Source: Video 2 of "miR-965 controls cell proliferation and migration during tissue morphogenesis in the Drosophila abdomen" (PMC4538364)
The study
The authors delete miR-965 in Drosophila and use live imaging of pupae to ask what it does in histoblasts, the small diploid progenitor cells of the adult abdominal epidermis. Histoblasts lie in nests among large polyploid larval epidermal cells, are quiescent in the larva and become active at the start of pupal development.

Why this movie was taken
It shows the early pupal period, called the division phase, in a miR-965 mutant (KO2, esg-GAL4>UAS-nuclear GFP/KO1), for comparison with control and rescued pupae filmed separately. Green is nuclear GFP driven by esg-GAL4, used to label histoblasts. Single panel; ADHN and PDHN mark the anterior and posterior dorsal histoblast nests; A (top) is anterior, P (bottom) posterior. Labels and scale bar (50 µm) are on the first frame but not the last. The animal was collected at 0 h after puparium formation; the printed clock runs from 00:00:00 to 09:00:00 (read as hours) over 55 frames, about 10 min apart if evenly spaced.

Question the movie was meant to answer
Without miR-965, what do the cells of the dorsal histoblast nests do during the first hours of pupal development: do they divide, when, and what happens to their number, size and appearance?

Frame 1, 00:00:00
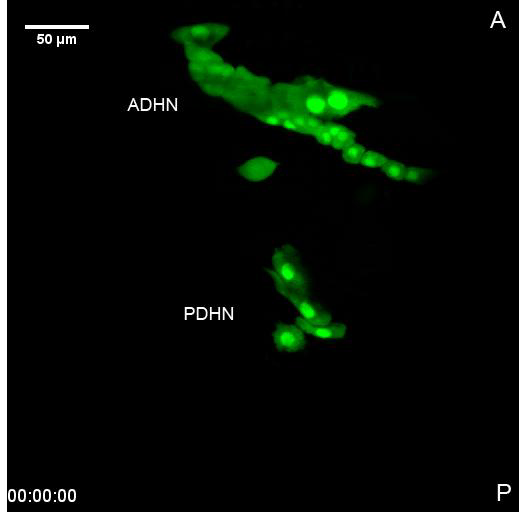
The adult abdominal epidermis comes from histoblasts, small diploid cells set aside in nests among large polyploid larval epidermal cells. In wild-type animals they wait through larval life arrested in G2. The ecdysone pulse at pupariation then releases them by inducing the Cdc25 phosphatase String, and they divide rapidly with little growth between divisions, so cells become more numerous and smaller (PMC2672598). Only later do the nests spread and replace the larval cells. This movie asks whether that programme starts and proceeds without miR-965.

At 0 h the posterior nest shows just four labelled cells, large and well separated, and the anterior nest trails a chain of compact cells, each with one small nucleus. In these cells the esg-driven GFP is concentrated in the nucleus but also fills the cytoplasm, which implies intact nuclear envelopes, so they are in interphase, although GFP cannot show that they are in G2. The main body of the anterior nest differs: most of its cells are evenly filled with no distinct nucleus, so they could be in mitosis, newly divided, or simply lying deeper. Two much larger nuclei beside the chain probably belong to polyploid larval cells that also express the driver. The isolated cell between the nests also lacks a distinct nucleus, and its identity is uncertain.

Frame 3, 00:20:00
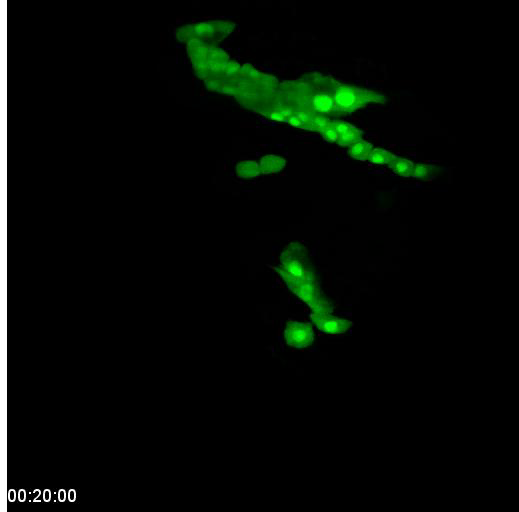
One cell has divided, so at least one cell in this mutant can complete division within the first 10 minutes. The isolated cell between the nests resolves into two similar-sized daughters by 10 minutes, which remain side by side at 20. This clarifies my first note: its lack of a distinct nucleus at 0 h probably meant it was already in mitosis, its envelope leaky and its GFP mixed with cytoplasm. The daughters still show even GFP, probably because nuclear import has not yet restored the contrast. Dividing argues against a polyploid larval cell and favours a histoblast, though its nest is unclear.

A posterior-nest cell may be next. Its nucleus shifts toward the middle of the elongated cell, then loses much of its GFP contrast by 20 minutes, as expected if it is entering mitosis, though a focus change could contribute. The other three posterior cells and the anterior chain keep distinct nuclei, so entry is not synchronous.

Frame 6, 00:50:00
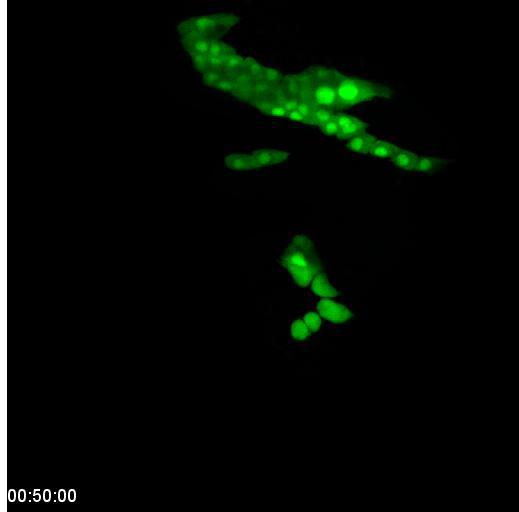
The posterior nest is now dividing nearly in step, so histoblasts here can leave arrest and complete mitosis without miR-965. Three of its four cells lose nuclear GFP contrast by 40 minutes, as leaky envelopes at mitosis would predict. The elongated cell, suspected earlier, and the rounded cell at the nest's posterior edge have each split by 50 minutes. The third is still undivided but evenly filled, probably in mitosis, while the most anterior cell keeps a bright nucleus. Four labelled cells have become six, and the daughters are clearly smaller than their mothers, fitting division without growth, probably driven by String.

The isolated pair's nuclei return from 30 minutes and are clear by 50 as the cells flatten and lengthen, supporting slow GFP re-import after division. Many small nuclei appear in the main body of the anterior nest over the same half hour, so these cells may likewise have divided at or shortly before 0 h. No split was seen there, and a focus change could also contribute, although the giant nuclei and the chain were already distinct.

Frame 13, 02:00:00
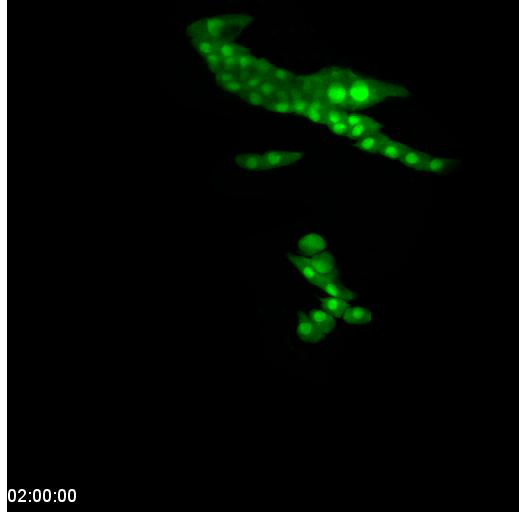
All four labelled founders of the posterior nest have now completed a first division without miR-965, giving eight cells, but not in strict unison. The third founder divides by 1:00. The most anterior lags: its nuclear GFP disperses by 1:20, it rounds up, and it splits by 1:50, about an hour after the first two. Its daughters are still evenly filled at 2:00, so "nearly in step" applied to only three founders. The lag probably reflects later accumulation of String.

The older daughters return to interphase, regaining nuclear GFP, and some stretch into tapered shapes. Nuclei reappear about 20–40 minutes after division, supporting slow re-import. None has divided again, nor has the isolated pair after nearly two hours. They are probably replicating DNA or in G2, which GFP cannot show.

The anterior nest shows no clear division; its four-cell tail is unchanged, though some nuclei look more distinct. The two giant nuclei also persist undivided, consistent with larval cells.

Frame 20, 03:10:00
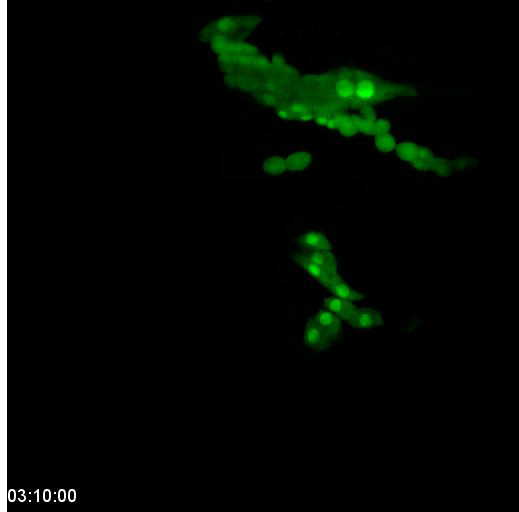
The anterior nest is now dividing as a wave, so it too can activate mitosis without miR-965. Cells near the giant nuclei lose nuclear GFP contrast first, by 2:10–2:20; small nuclei reappear along the nest's posterior edge by 3:00, probably in daughters. In the tail, division starts at the tip: the outer two cells have split by 3:00, while the inner two are rounded and evenly filled at 3:10. The rest of the nest has largely lost its nuclei too, suggesting widespread mitosis, though crowding hides most splits.

The isolated pair is probably entering a second mitosis: both cells round up and lose nuclear contrast by 3:10, about three hours after their birth. The anterior nest peaks alongside them, so this may be its second round as well.

The posterior nest remains at eight interphase cells, its youngest daughters having rebuilt nuclei. Its older daughters are only about 2 h 20 min old, so they are not clearly late. The giant nuclei stay intact, supporting their larval identity.

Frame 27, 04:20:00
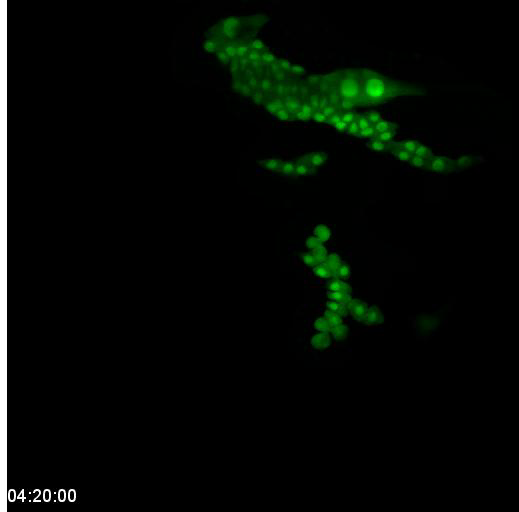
The mutant histoblasts have now completed a second division, so without miR-965 they not only leave arrest but keep cycling. The isolated pair becomes four by 3:30 and rebuilds nuclei by 4:00. In the posterior nest, the first split comes by 3:40; mitosis then spreads to both ends, and eight cells become about sixteen by 4:20. Some are still rounded and evenly filled, just out of mitosis. The most anterior cell is again among the last, so its earlier delay partly carries over. Successive divisions lie roughly 2.5–3.5 h apart, and the cells shrink again, indicating little growth between them. In wild-type histoblasts, stored Cyclin E allows S phase without a G1 (PMC2672598); this could apply here, but GFP cannot show it.

The anterior nest finishes its wave: small nuclei return at its margins, then its interior, confirming widespread mitosis. Its tail has also finished, from the tip inward: the inner two cells split by about 3:20, and the outer three cells of the original four now hold six nuclei, two from each, with the tip pair the dimmest. The giant nuclei remain undivided.

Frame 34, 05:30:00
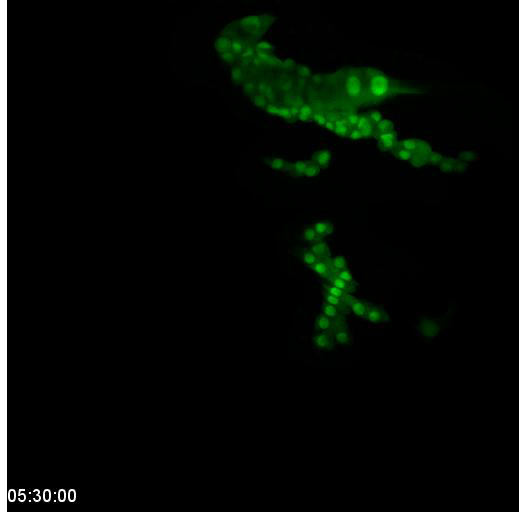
The mutant histoblasts are mostly in interphase between divisions, but a new mitotic round is starting in the anterior nest, led by the tip of its tail. The posterior nest finishes its second round: its last rounded, evenly filled cells regain nuclear GFP by about 5:00, leaving roughly sixteen small cells with none clearly dividing again. The isolated four also keep their nuclei; two hours after their birth, the rounding of one end cell could be an early step toward mitosis.

In the tail, the two daughters of the tip cell lose nuclear contrast and round up at 5:00–5:10, then become four by 5:20. They were born at about 2:50, so this is their next division, about 2.5 h later, and the tip leads as it did in the previous round. Beside them, two nuclei of the neighbouring pair give way to one large, evenly filled body by 5:30, probably two overlapping mitotic cells, as expected if the round is moving inward again.

In the main anterior nest, cells near the giant nuclei also round up and fill evenly, suggesting mitotic entry, though tissue shift and focus could contribute. The two giant nuclei remain undivided.

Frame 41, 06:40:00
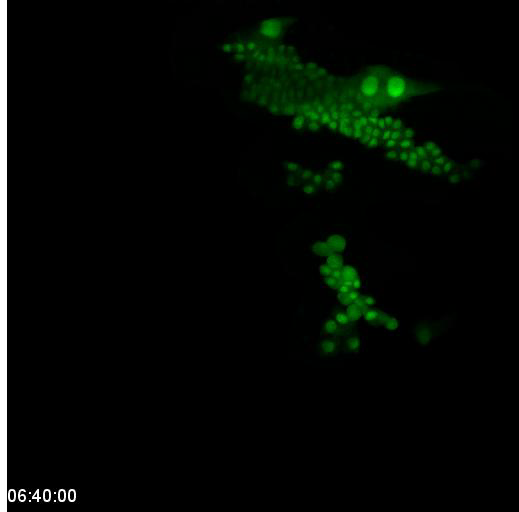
The mutant histoblasts are going through another mitotic round in all three groups, so they keep cycling without miR-965 for at least three divisions where lineage is traceable. The isolated four lose nuclear GFP and round up by 5:50, split around 6:00 and show nuclei again by 6:20. One cell has thus become eight, about 2.5 h after the previous split.

The main anterior nest follows a similar schedule, confirming the suspected entry at 5:30. Rounded, evenly filled cells near the giant nuclei give way by 6:20 to many smaller nuclei, further evidence of division with little growth. The large tail body also resolves into small cells by 6:40, favouring overlapping mitotic cells over fusion.

The posterior nest starts its third round near its middle at about 5:50. By 6:40 small daughters sit beside rounded cells, the anterior pair is evenly filled, and the posterior end keeps its nuclei. This centre-to-ends order repeats the second round, perhaps reflecting inherited cycle timing. The giant nuclei remain undivided.

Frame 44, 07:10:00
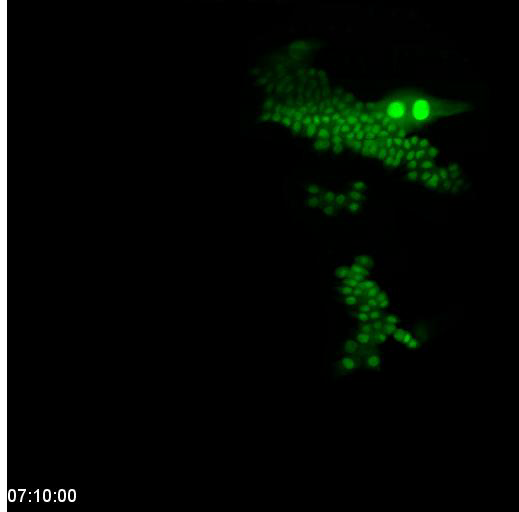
The posterior nest is finishing most of its third division without miR-965. The large, evenly filled anterior pair gives way to smaller cells by 6:50–7:00, and most of these show nuclei again at 7:10. Cells along the lateral arm also split, so the nest now holds nearly thirty small cells.

Three posterior-end cells lag, still large and undivided. Two keep bright nuclei, while the third's contrast fades by 7:10, perhaps marking mitotic entry. With the first third-round splits about an hour earlier, mitoses are now spread over a longer period than in the second round. Synchrony therefore appears to be loosening, probably as small differences in S-phase or G2 length accumulate.

The isolated eight stay in interphase, about 70 minutes after birth. The anterior nest also looks largely interphase, with many small nuclei sharp along its posterior side. Its anterior part and a third large nucleus there fade as the tissue shifts, probably through depth rather than cell loss. The giant pair remains undivided.

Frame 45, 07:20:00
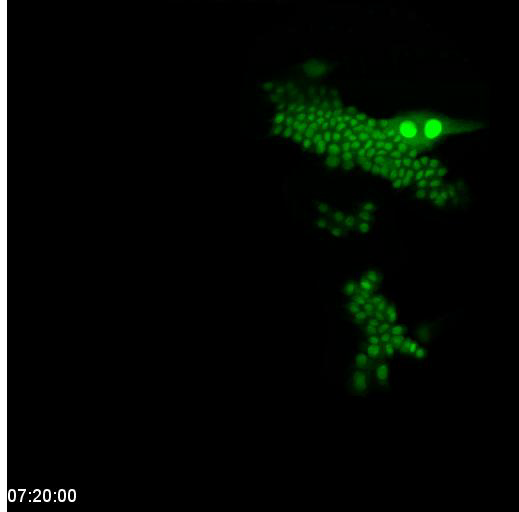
The mutant histoblasts are mostly in interphase between divisions, with only a few stragglers. At the posterior nest's trailing end, the three late cells are still undivided. Two of their nuclei look stretched lengthwise, and the rearmost is blurred, but the whole tissue has moved posteriorly by roughly 10 µm in ten minutes, so motion explains this at least as well as entry into mitosis. None has rounded up or split. The cell whose nucleus was fading now shows a compact, fairly even signal, which could be its nucleus alone or early mitosis. At this nest's anterior end, the youngest daughters show clearer nuclei, as expected if GFP re-import continues.

The isolated eight keep their nuclei. The anterior nest is packed with small interphase nuclei, apart from a few larger, diffuse cells along its posterior edge that may be its own laggards. Its previously dim anterior cells sharpen as the tissue shifts posteriorly, and the third large nucleus persists, supporting my reading of depth change rather than cell loss. The giant pair remains undivided.

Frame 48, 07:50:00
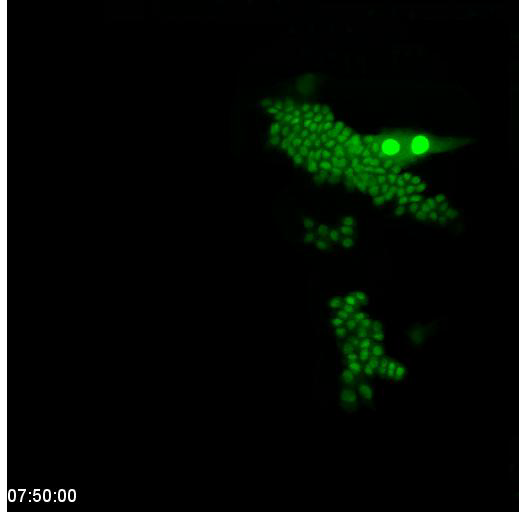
The mutant histoblasts spend this half hour mainly in interphase, with a few cells of the anterior nest apparently in mitosis. In the middle of that nest, posterior to the giant nuclei, a large, evenly filled round body stands out by 7:40 and gives way to smaller, less distinct cells by 7:50. This is probably a rounded cell dividing, though overlapping cells are possible. A few diffuse cells near the giant nuclei could be further laggards or the start of another round.

The posterior nest's three late cells have still not split, and each shows a single nucleus again once the tissue steadies at 7:30–7:40. Their third cycle is clearly longer than their neighbours', possibly through a prolonged G2.

The isolated eight remain in interphase nearly two hours after birth, still within their usual cycle of roughly 2.5–3.5 h. All the groups shift together without spreading apart, so migration is not yet evident. The giant nuclei remain undivided.

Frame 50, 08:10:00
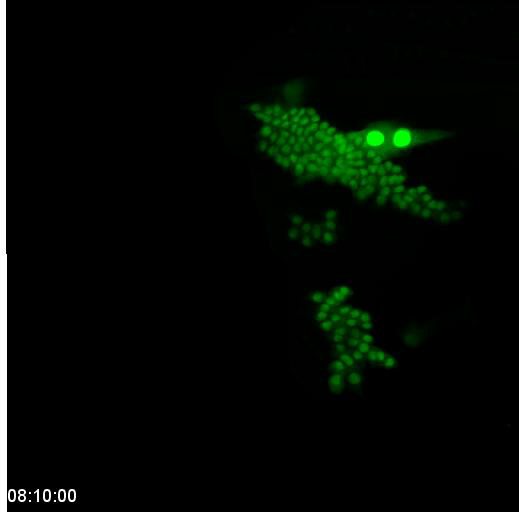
The mutant histoblasts remain almost entirely in interphase, in the gap between their third and fourth rounds, and no split is clear in these 20 minutes. The isolated group still has eight cells, about 2 h 10 min after birth. One of its central cells has weaker nuclear contrast, possibly an early sign of mitotic entry, but it is dim and has not rounded up.

In the posterior nest, the three late cells still keep nuclei and have not divided, more than two hours after their neighbours began the third round. They were born at about 4:20, so their interphase has already lasted nearly four hours, probably extended in G2.

The anterior nest's tail now reaches farther from the giant nuclei, with dim nuclei at its tip. Nuclei look briefly stretched at 8:00 and recover by 8:10, so tissue movement, probably muscle contraction, explains this better than histoblast migration. The giant nuclei remain undivided beside the nest, so larval-cell replacement is not evident.

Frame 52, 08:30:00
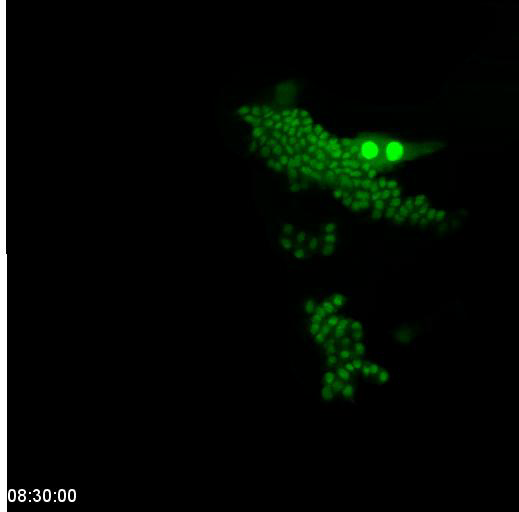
The mutant histoblasts remain mostly in interphase, but one of the posterior nest's late cells has probably divided at last. At 8:20 its rear cells smear as the tissue moves; by 8:30 the rearmost has been replaced by two adjoining, evenly filled bodies, the appearance of newborn daughters in every earlier round. That cell was born at about 4:20, so its third cycle lasted about four hours, against roughly 2.5 h for many of its neighbours. The other two late cells keep single, large nuclei, so their long interphase, probably in G2, continues. The nest shows no fourth round, about 2 h 40 min after its third began.

The isolated eight keep their nuclei about 2.5 h after birth. The central cell that looked weak at 8:10 shows a distinct nucleus again, so mitotic entry there is not supported. The same lineage needed about 2.5 h for its previous cycle, so a fourth division is now due, but a short delay cannot be told from a lengthening cycle.

Along the anterior nest's posterior edge, a diffuse patch becomes a small outgrowth with nuclei by 8:30. These could be recent daughters re-importing GFP, or cells tilting into focus; one such point does not establish migration. The giant nuclei persist undivided.

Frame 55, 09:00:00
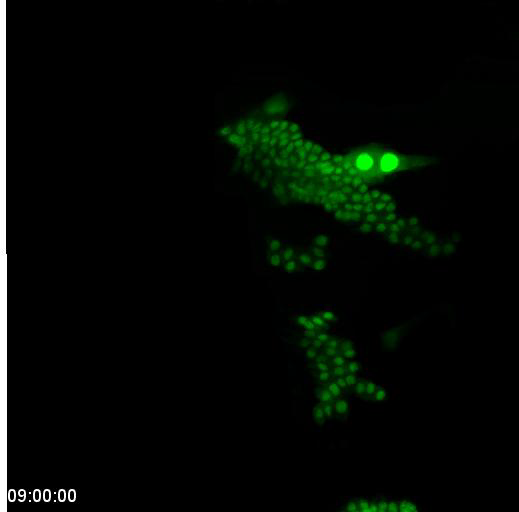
By 9 h, the mutant histoblasts have completed at least three rounds of division in most lineages I can follow, and most are now in interphase. One founder has made the isolated eight, and the posterior nest has grown from four labelled cells to about thirty smaller ones. The isolated eight remain undivided three hours after birth, although their previous cycle took about 2.5 h. In wild-type histoblasts, stored Cyclin E runs down by the third cycle, and divisions then become slower and less synchronous (PMC2672598), so a pause here need not be a mutant effect.

At the posterior nest's rear, the two new bodies dim in the moving tissue at 8:40 and each shows a small nucleus by 8:50, confirming that this late cell divided. The other two late cells still have single, larger nuclei, more than four and a half hours after their birth. The anterior nest's outgrowth fades into a diffuse edge, so tilt or depth explains it better than migration. Posteriorly, a row of small nuclei appears within ten minutes, too fast for proliferation, probably the next segment's nest brought into view by abdominal movement.

Losing miR-965 therefore does not block activation or repeated division. The giant nuclei remain undivided, and larval-cell replacement is not yet evident.

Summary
In wild type, histoblasts wait in G2 until ecdysone releases them through String. In this mutant, one isolated cell was probably already in mitosis at 0 h and had split by 0:10. The four labelled posterior-nest cells became eight between about 0:50 and 1:50, about sixteen by 4:20, and about thirty by 7:10. The isolated lineage reached two, four and eight cells at about 0:10, 3:30 and 6:00. The anterior nest divided in waves, clearest around 2:10–4:00 and 5:10–6:40; its main body may also have divided around 0 h, but crowding prevents counts.

At each mitosis, GFP spread through a rounded cell as its nuclear envelope became leaky, and nuclei reappeared 20–40 minutes after division. The posterior nest's labelled area stayed near 1,700–2,050 µm², while area per cell fell from about 440 to 235, 120 and 60 µm², so the cells divided with little growth. From about 7:20 most cells were in interphase, though one late posterior cell divided around 8:30. The giant nuclei, probably larval, neither divided nor disappeared, and the nests had not visibly begun to spread.

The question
Without miR-965, dorsal histoblasts do divide, starting within the first ten minutes of imaging and completing three rounds in most traceable cells, about 2.5–3.5 h apart. The posterior nest and isolated cells show this best: compare 0:00, 2:00, 4:20, 6:40 and 7:50. Numbers rise roughly eightfold, while cells become smaller and more closely packed. I see no bright, fragmenting cells like those in the mutant pupa filmed separately for apoptosis, although hidden losses are possible.

The control and rescue pupae suggest what differs. Their clearest posterior-nest cells first split at about 2:40–3:00, one to two hours later than here, and have mostly divided only twice by 9:00. The mutant therefore seems to start earlier and fit in one more posterior round, rather than cycle much faster: its interval matches the 2.5 h reported for wild type, where proliferation begins at 1–2 h (PMC2672598). The control's anterior nest, however, has cells entering mitosis by 0:20, so early mitosis is not unique to the mutant. With one pupa each, and staging that could be off by an hour, this is suggestive only. GFP also cannot separate S phase from G2.

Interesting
1. Mitotic timing runs in families. Second and third rounds in the posterior nest spread from the middle to the ends; in the anterior nest's tail, two successive rounds began at the tip, about 2.5 h apart, and moved inward. Three rear posterior cells lagged: one divided after about four hours, and two had not by 9:00. Inherited String or cycle-length differences could explain this. I am fairly confident of the pattern, not the cause. Lineage tracking with a FUCCI reporter and a String reporter would test it.

2. The posterior nest began dividing earlier than in the control and rescue pupae, and an isolated cell was probably in mitosis at 0 h. Early release from G2 arrest without miR-965, perhaps through earlier String, is my guess. I am confident of the times and unsure of the cause. Histone and String reporters in several carefully staged mutants and controls, filmed from before pupariation, would test it.

3. The isolated eight had not divided three hours after birth, whereas their previous cycle took about 2.5 h. Wild-type cycles also slow after the third, as stored Cyclin E runs out (PMC2672598), so this is probably the normal change of programme. Imaging stress is possible. Longer imaging with PCNA, and varied light dose, would help.

